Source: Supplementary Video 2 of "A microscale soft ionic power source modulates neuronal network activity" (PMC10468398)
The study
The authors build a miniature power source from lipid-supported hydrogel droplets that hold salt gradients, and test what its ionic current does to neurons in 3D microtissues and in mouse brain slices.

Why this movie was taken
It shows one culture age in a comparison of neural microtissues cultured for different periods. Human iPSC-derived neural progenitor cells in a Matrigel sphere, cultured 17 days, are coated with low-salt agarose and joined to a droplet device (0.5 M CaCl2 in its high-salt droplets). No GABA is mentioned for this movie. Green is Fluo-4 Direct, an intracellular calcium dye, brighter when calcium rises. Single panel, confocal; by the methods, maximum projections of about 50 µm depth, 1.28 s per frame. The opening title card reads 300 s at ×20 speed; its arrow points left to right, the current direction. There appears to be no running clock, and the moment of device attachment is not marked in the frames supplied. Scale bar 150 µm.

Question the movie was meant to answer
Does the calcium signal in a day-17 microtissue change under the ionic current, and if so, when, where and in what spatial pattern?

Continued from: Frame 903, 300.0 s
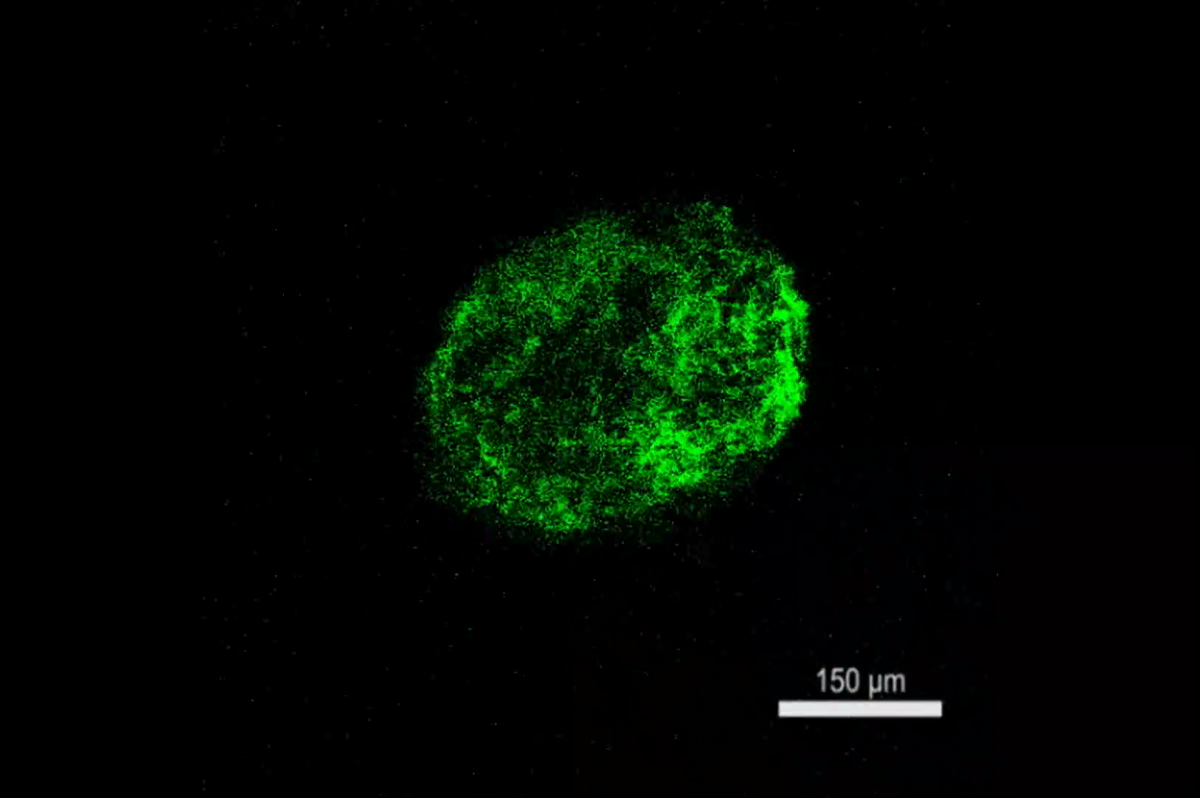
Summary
Neural cells keep cytosolic calcium low by pumping it out and into the endoplasmic reticulum; depolarisation or extra calcium outside can tip that balance towards entry. After the title card, this day-17 microtissue appears at 49.9 s with Fluo-4 faint in most cells and stronger downstream. By about 75 to 85 s calcium begins to rise on the upstream lower side. The rise spreads as a broad gradient, reaching half its gain near 115 s in the upstream lower corner and lower flank, 134 s in the centre, 155 s in the far edge and arc, and 174 s on the downstream upper side. Fluo-4 ends about 2.6 times above its start. Most cells level off by about 200 to 235 s, the upper side keeps climbing slightly, and the first cells to rise slip by about 5% after 235 s.

No tissue-wide flash appeared. A slow climb to a plateau suggests that prolonged calcium entry came to be balanced by pumps, exchangers and stores. Entry through depolarised channels and ion delivery from the droplets are both plausible, but neither was measured.

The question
The movie answers when, where and in what pattern, but not why. Fluo-4 increases everywhere, mostly between about 85 and 200 s, and stays high to 300 s. The rise crosses the tissue in order, upstream first, at roughly 4 to 5 µm/s along an oblique path from the upstream lower corner to the downstream upper side, so it agrees with the current direction only in part. It is a shallow gradient in timing rather than a sharp front. Times and speed are provisional, because they come from frame numbers and the file holds more distinct images than 1.28 s per frame allows. The rise cannot be tied to the current, because attachment time, a matched no-current control and recovery are missing. One-sided dye uptake, focus shift and cell stress remain alternatives.

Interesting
1. The brightest downstream cells add most signal, but in proportion they gain no more than others: about 2.3 to 2.9 times, against about 3 times along the upstream rim and lower flank. They may simply hold more dye. The measurement is fairly certain, the cause is not. A ratiometric sensor, with staining for neuronal markers and channels afterwards, would test it.

2. The day-3 tissue in the companion movie also brightens upstream first, at a similar 3 to 4 µm/s, but it dims again in the same order, and its upstream cells end far below their peak. The day-17 tissue holds its rise. Older cells may have longer-lasting entry or weaker clearance, or the day-3 cells may have lost dye. This is one tissue per age, so the age effect is a guess. Replicates, a longer recording and ionomycin at the end to test remaining dye would help.

3. The tissue drifts steadily through the recording: between 87.8 and 300 s it moves about 6 to 9 µm towards its lower flank and 4 to 7 µm downstream, the downstream end moving further downstream. Gel swelling, water flow or stage drift could cause this. Drift is steady while calcium rises in a burst, and the order survives drift correction, so sideways drift does not create it; drift in depth was not measured. Fiducial beads and an equal-salt control device would test the cause.

